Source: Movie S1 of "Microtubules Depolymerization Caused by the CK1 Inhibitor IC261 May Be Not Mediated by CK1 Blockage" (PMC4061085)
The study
IC261 is used in many studies to block the casein kinase 1 (CK1) isoforms delta and epsilon. The authors examine what it does to cultured cells, and compare it with two drugs that act on microtubules: nocodazole, which destabilises them, and taxol, which stabilises them.

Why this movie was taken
To follow the trans-Golgi network (TGN) in living cells before and after each drug. Normal rat kidney (NRK) cells stably express TGN38-EGFP, a marker of the TGN; signal appears dark on a light background. Time-lapse fluorescence microscopy in a flow-through chamber. Top row, left to right: DMSO 1:1000 (0.1%, solvent control), IC261 50 µM, taxol 10 µM plus IC261 50 µM. Bottom row: taxol 10 µM, nocodazole 5 µM, empty black panel. Drugs go in at 0 min, although some labels name them from the start; in the combination panel, taxol alone is given from -10 min and taxol plus IC261 from 0 min. The printed clock runs from -29 to 60 min, about 1 min per frame. Scale not given.

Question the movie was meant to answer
Does the shape or distribution of the TGN change after each treatment, and if so, when and how?

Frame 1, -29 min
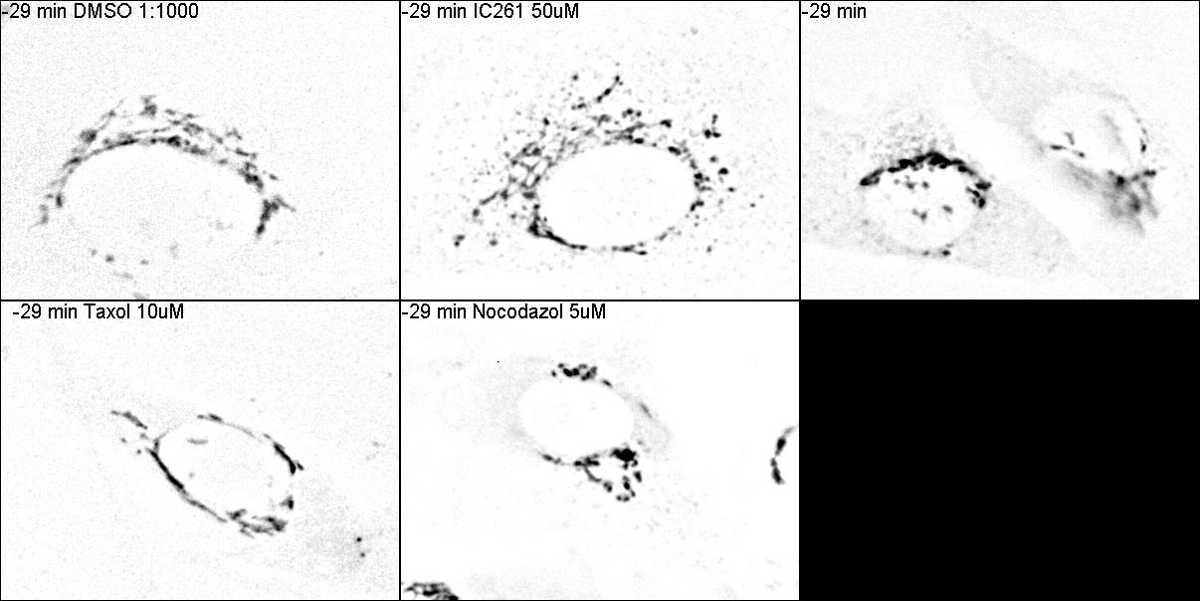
The trans-Golgi network (TGN) is the sorting station at the Golgi's exit face, where cargo is packed into carriers bound for the cell surface and endosomes. TGN38-EGFP reports it because TGN38 cycles to the plasma membrane and back through endosomes, yet resides mostly in the TGN. In mammalian cells generally, dynein pulls Golgi membranes along microtubules toward the centrosome, and microtubules nucleated at the Golgi help link its stacks into a ribbon beside the nucleus. TGN shape is therefore a readout of the microtubule array. The experiment asks whether IC261 disturbs it, whether the change resembles that caused by nocodazole or by taxol, and whether taxol pretreatment alters it.

No drug is present yet, so these are baselines, and they differ. The DMSO cell's TGN caps one side of its nucleus as a connected crescent, and a cell in the combination panel has a denser one. The future IC261 cell has a looser net around the nucleus with many outlying puncta, probably carriers or endosomes. In the taxol cell, thin strands hug the nucleus, while the nocodazole cell already holds separate clumps on opposite sides. Scattered or clumped TGN is thus not in itself a drug effect; each cell must be compared with its own past.

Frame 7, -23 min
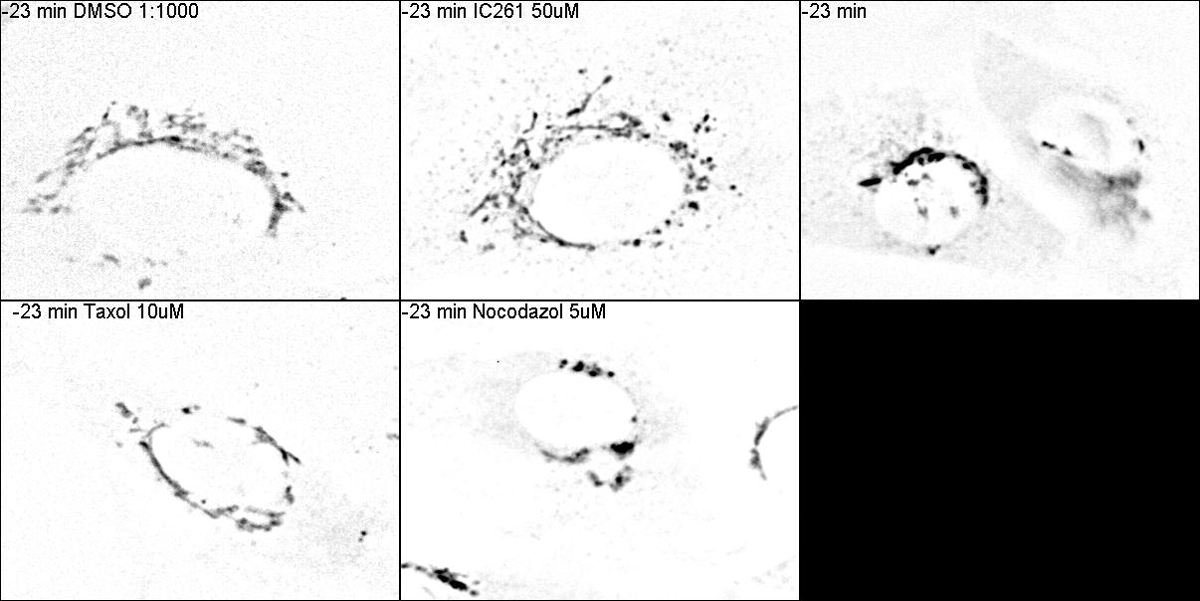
Before any drug, the TGN is remodelling locally while its overall position holds, as expected if motors keep moving membrane along an intact microtubule array. The DMSO cell keeps its crescent, though its outer strands rearrange and one end reaches slightly farther from the nucleus. In the future IC261 cell, the net and long outer strand persist, while the thick bundle along the nuclear edge thins and a stretch nearby becomes more punctate. Motor pulling and membrane fission or fusion could do this, but slight focus changes could also hide thin connections.

The nocodazole cell changes most: the open, beaded loop of TGN below its nucleus draws in modestly over several minutes and becomes two nearby clumps, while the clump on the opposite side stays put. Both groups of beads soften over the same minutes, so part of this merging is probably loss of focus; only the loop's shorter reach points to real compaction. Its neighbours shift relative to it, so these cells are probably motile. Local rearrangement and apparent breaks therefore occur without drug; a drug effect must exceed this, for example by dispersing the whole TGN.

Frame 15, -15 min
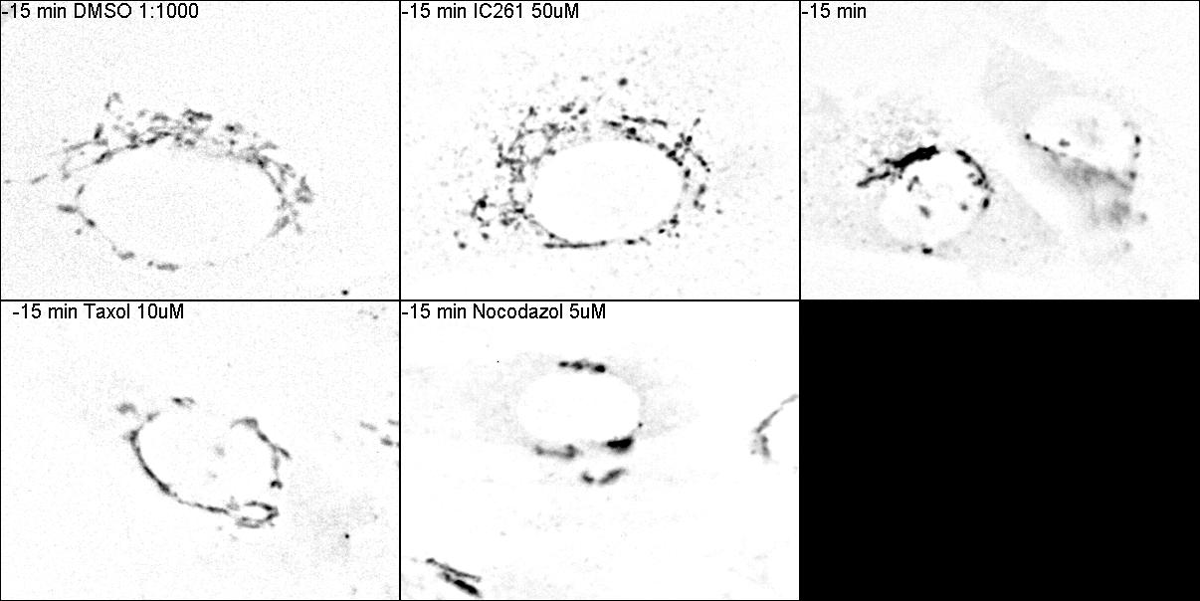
The TGN is still undrugged, and it is reshaping more in the solvent-control cell than anywhere else. Around -20 to -18 min, one tip of its crescent becomes a forked strand beside the nucleus. By -16 min a faint thread runs from this fork along the nuclear rim to patches on the far side, which now lie closer to the rim, so the crescent nearly becomes a ring. Motors could be drawing out a membrane tubule that joins these outlying elements. A small focus shift could also bring existing membrane at the rim into view, so a new connection is not proven.

The future IC261 cell loses its long outer strand by about -20 min, and its net becomes more beaded, yet it stays around the nucleus. In the future combination cell, the connected crescent parts at about -22 to -21 min into a dense bundle and a separate arc along the other side of the nucleus; the bundle then thickens while its outer arm thins. The nocodazole cell's clumps hold their places but blur slightly. Beading, strand loss, nuclear encirclement and even a lasting break in the ribbon thus all belong to the untreated range.

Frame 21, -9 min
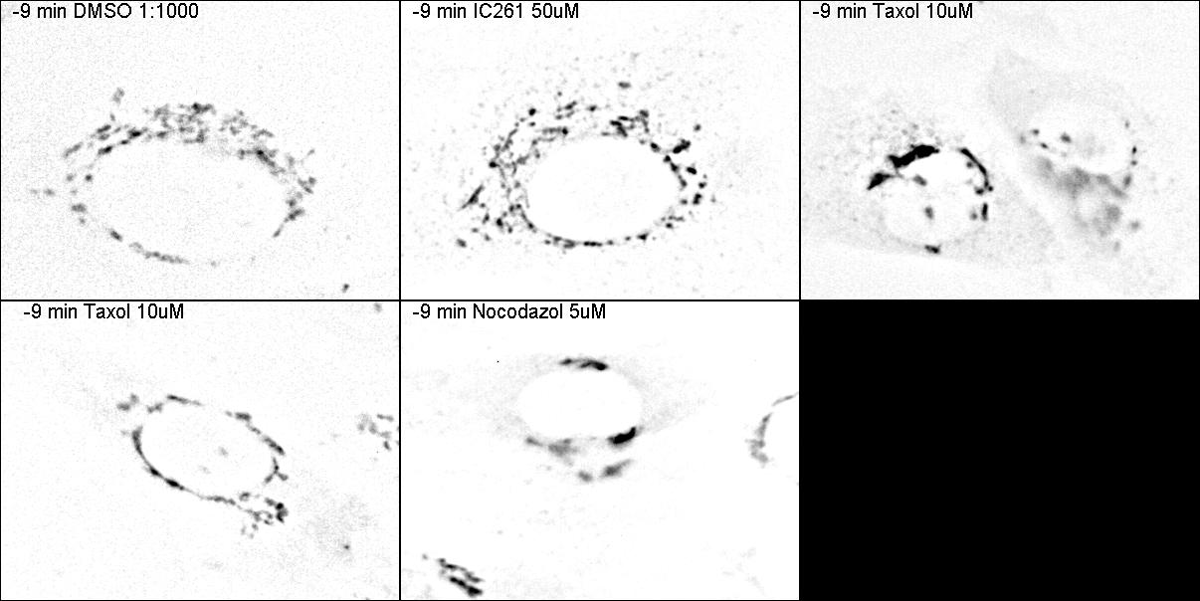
Taxol reaches the combination cell at -10 min, and one minute later its TGN shows no change that can be pinned on the drug. Taxol binds along microtubules and suppresses their disassembly, so motors should still have tracks, and any TGN rearrangement would probably follow slow reorganisation of the array. The crescent's outer arm was thin and joined to the dense bundle until about -11 min; by -9 min it is a shorter, thicker clump, nearly detached. Retraction or fission could explain this, but it begins around the medium change, when a slight focus shift could hide a thin bridge.

Elsewhere the untreated TGN keeps remodelling. The taxol-only cell, still undrugged, loses the small loop at one end of its perinuclear ring, which becomes a cluster of short pieces. In the future IC261 cell, outlying elements on one side gather into a branched patch and a dense spot appears on the opposite side, yet the net remains perinuclear. The DMSO and nocodazole cells keep their overall layouts.

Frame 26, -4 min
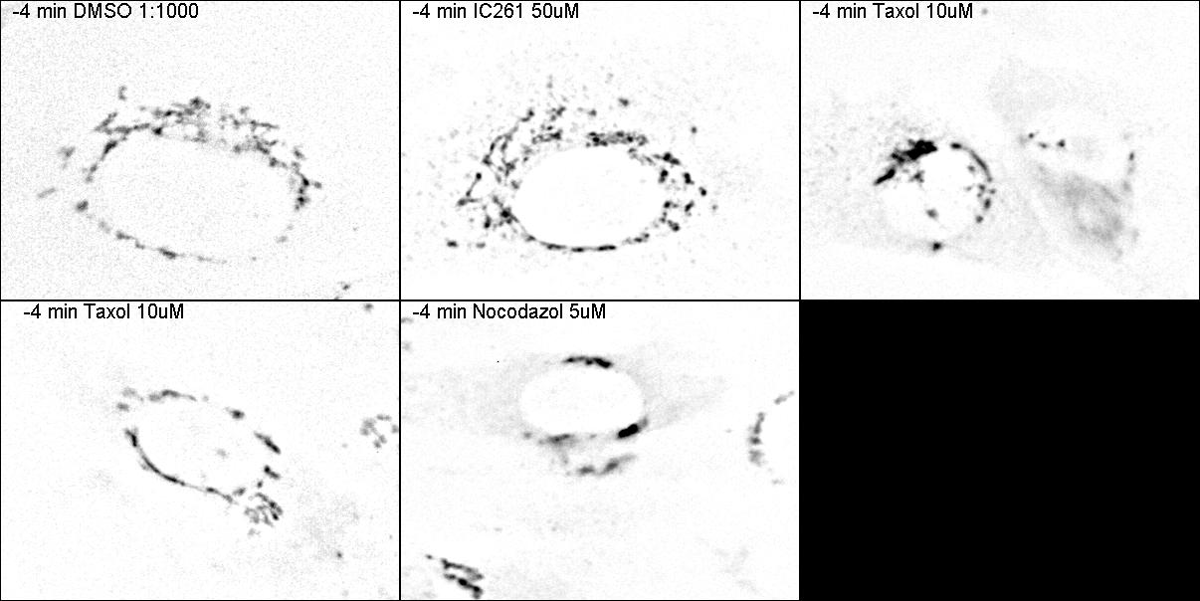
Six minutes into taxol, the combination cell's TGN is still beside the nucleus, with no dispersal. Its outer clump, which looked nearly detached, lengthens again into a strand by about -7 min and now almost meets the dense bundle. That weakens the earlier idea of lasting fission; a brief retraction or a thin bridge lost from focus fits better. The bundle becomes blockier and the arc on the opposite nuclear rim thinner and more beaded, but untreated cells beaded similarly, so taxol cannot be blamed.

In the future IC261 cell, a cluster at the nuclear edge spreads from about -6 min into a short bar along the rim, while the branched patch loosens. This is probably motor-driven rearrangement on an intact microtubule array. The undrugged taxol-only cell's ring opens further gaps, and one of the nocodazole cell's clumps becomes a wavy strand. The DMSO crescent holds. Separation and re-extension are therefore both baseline behaviour.

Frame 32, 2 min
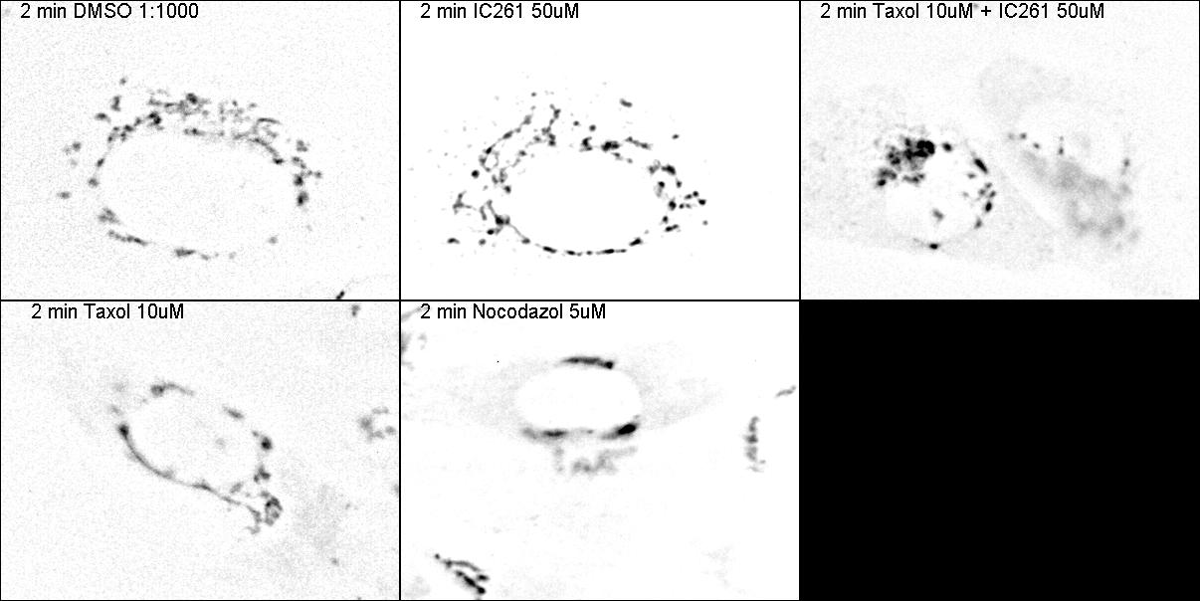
Two minutes after the drugs arrive, no TGN has dispersed or collapsed. In other cells nocodazole removes most microtubules within minutes, but Golgi scattering takes longer, so intact positions are expected here. The nocodazole cell keeps its clumps on opposite sides of the nucleus; membrane along the lower rim sharpens while the wavy strand beyond it fades, perhaps a focus shift. The DMSO crescent and the taxol cell's perinuclear ring also persist.

The IC261 cell's net still surrounds its nucleus. Its short rim bar became a beaded strand by -1 min, before IC261, so that beading is not the drug's doing. Between 1 and 2 min the net looks sparser and most faint puncta vanish, but the background drops abruptly too, so carrier loss cannot be inferred.

In the combination cell, the outer strand breaks into a cluster of short pieces from about -2 min, and the dense bundle then turns lumpier but stays juxtanuclear. This starts under taxol alone, so IC261 did not trigger it; taxol might contribute.

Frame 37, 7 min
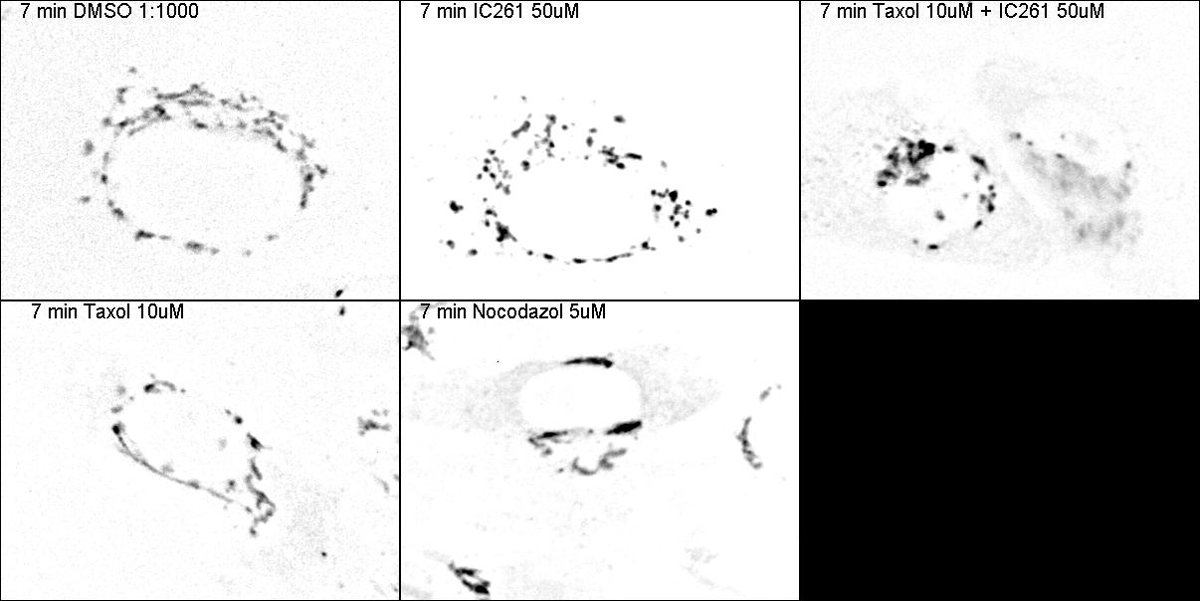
The IC261 cell's TGN is starting to break from a net into separate, rounded elements. The branched patch beside the nucleus draws in to a compact spot by about 4 min, and from 5 to 7 min the strands on the opposite side resolve into a cluster of round puncta. Total strand length only just dips below its pre-drug range by 4-6 min, so this is the onset: much of the net and the beaded strand along one rim persist, and most elements remain perinuclear. Loss of microtubule-based tension, which would let tubules retract or divide, is the likely cause. IC261 occupies tubulin's colchicine site (PMC7916759), and in this study's tubulin movie 50 µM IC261 removes most filaments from CV-1 cells by 5-7 min. A direct effect on membrane or kinase signalling could add to it.

The nocodazole cell's strands return at 3 min, blur at 4 and sharpen again, so their fading at 2 min was focus; its TGN has not scattered. In a neighbour, however, a pair of strands begins to shorten at 5-7 min, so nocodazole starts acting about as early as IC261. The combination cell's bundle, which had already opened into a lumpy cluster before IC261 arrived, barely changes. In the taxol cell, a terminal loop opens into a strand, within baseline remodelling, and the DMSO crescent holds.

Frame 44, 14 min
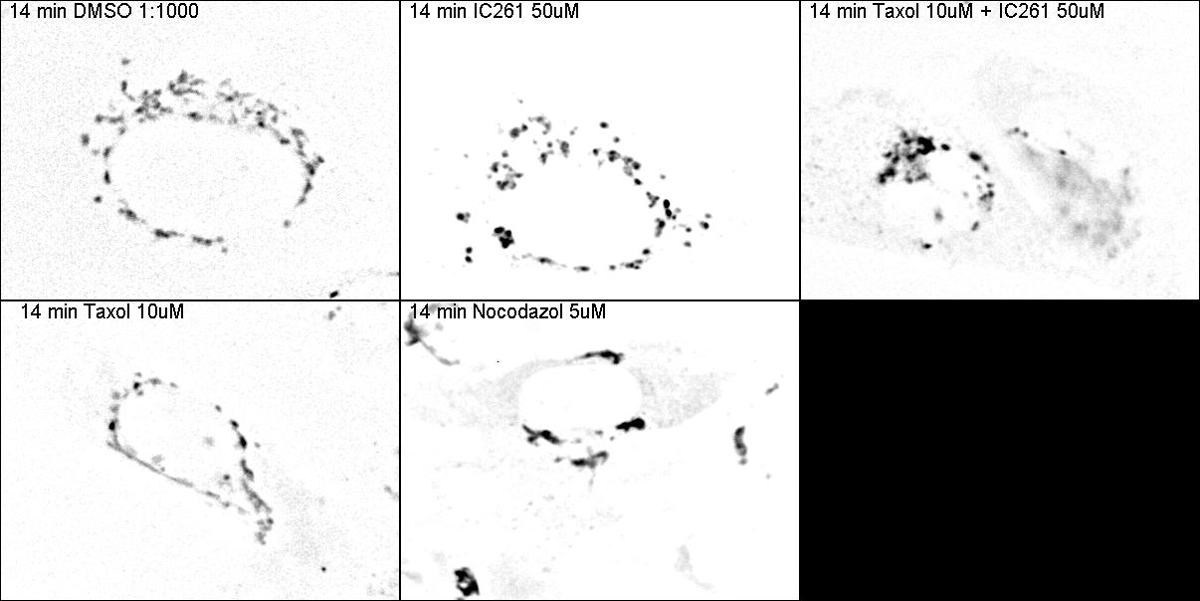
The IC261 cell's TGN keeps fragmenting and loses over a third of its strand length between 2 and 14 min, while the DMSO cell's falls only slightly. The beaded strand along one nuclear rim breaks into spaced dots, the bar on the opposite side resolves into puncta, and by 13 min the elements at one nuclear corner form a tight knot. The outlying puncta drift only slightly, so fragments are rounding up and clustering locally rather than dispersing. This would fit loss of microtubule pulling, but does not prove it.

The nocodazole cells respond by compaction, now with steady focus. From about 9 min the rim membrane separates into two thick clumps and the outer wavy strand shortens into a bar; the neighbour's paired strands fold into a compact loop little more than half their former length, and another neighbour's curved strand contracts too. As microtubules depolymerise, stretched membrane probably recoils before it scatters. One neighbour nevertheless lengthens a short thread from about 9 min, perhaps along surviving microtubules.

The combination cell's lumpy cluster stays juxtanuclear, so taxol may be protecting its position. Under taxol alone, the strands straighten and converge into a tail on one side of the nucleus, turning the ring into a teardrop; stabilised microtubules or a change in cell shape could stretch it this way. The DMSO crescent becomes choppier but stays dense and in place, so breakage alone remains weak evidence.

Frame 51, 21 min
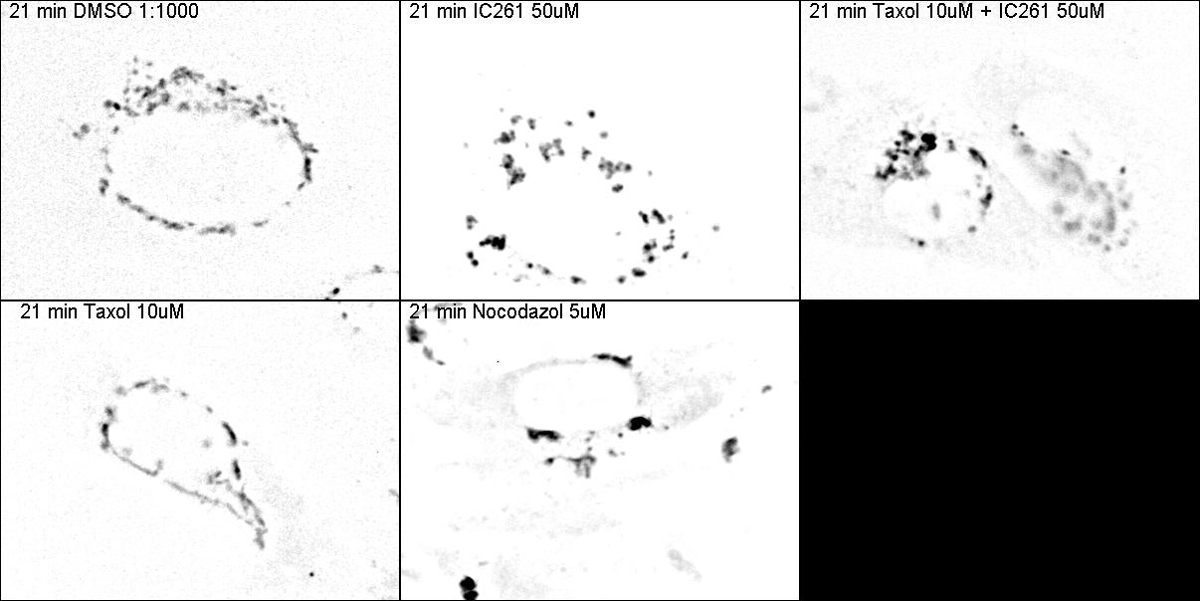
The IC261 cell's TGN is settling into separate islands around the nucleus. The chain along one side breaks into clusters at 15-16 min, and gaps between them widen by 21 min. The thin strand on the adjacent rim is reduced to spaced dots. Strand loss is now levelling off. The tight knot loosens from about 17 min into a short, lumpy row, so local clustering is not a one-way collapse. Pieces still move only slightly, which suggests weakened long-range transport.

In the nocodazole cell, compaction continues: one rim clump's tail shortens into a blunt bar by 19-20 min, and a few small puncta lie between the clumps. Threads extend from the outer bar around 15-17 min, then shorten. One neighbour's loop closes into a dense mass with two rounded lobes, and the other's long thread thickens, detaches from its parent mass and begins to pinch in two. This looks like recoil and fission, coarser than IC261's puncta.

The DMSO TGN instead fills in along the lower rim by 19-21 min, so imaging alone does not force breakup. Taxol leaves long strands intact. The combination cell's lumpy juxtanuclear cluster persists, consistent with protection, but its neighbour's blurred TGN resolves from about 17 min into separate rounded blobs along the cell. Part of that could be focus; if real, taxol does not keep the TGN whole in every cell.

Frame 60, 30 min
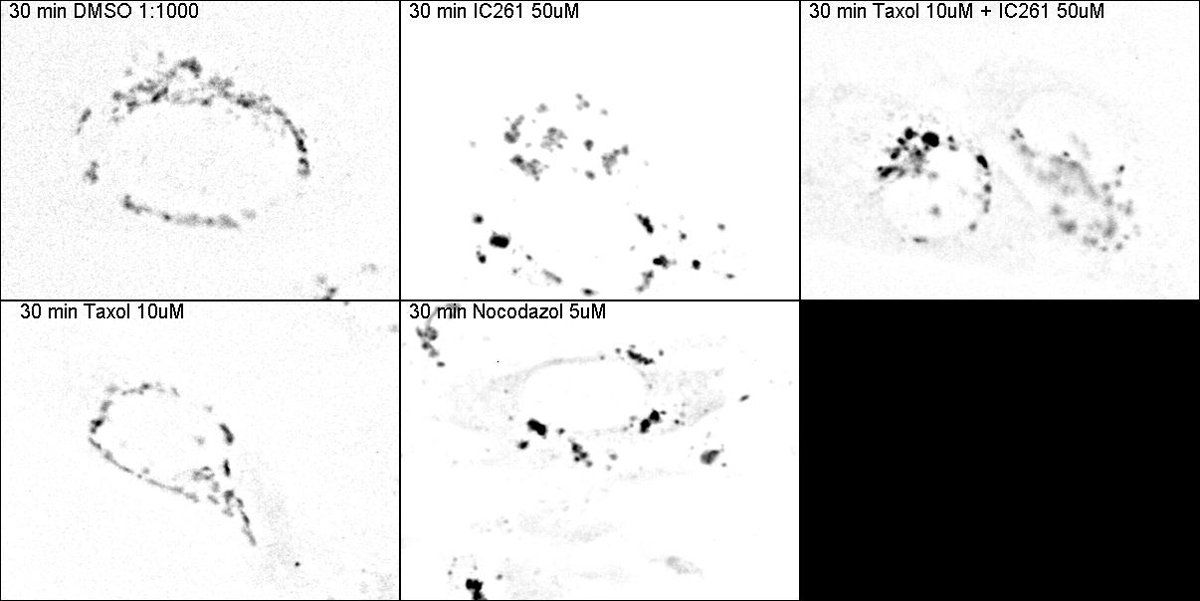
The nocodazole cell's TGN moves from compaction into fragmentation. Its outer bar shrinks to a small mass by 23-24 min, then separates into a row of puncta by 27-30 min. The clump at one nuclear edge divides into beads from about 24 min, and the strand on the opposite rim becomes dotted. Small puncta gather around these remnants, so breakup is still largely local. Without long microtubule tracks, pieces probably cannot be gathered back into a ribbon.

In the IC261 cell, some fragments now coarsen. The lumpy row condenses into one dense block, and paired puncta across the nucleus join or overlap by 27 min. A few dots lie farther out, while the paler upper islands may be slightly defocused. Both drugs now give separate TGN islands, as shared microtubule disruption would predict, though by different routes.

The combination cell's bundle stays juxtanuclear but forms rounder lumps, so any taxol protection looks incomplete. Taxol alone now shows beaded strands, though their perinuclear outline holds. The DMSO crescent persists despite rim gaps and late blur.

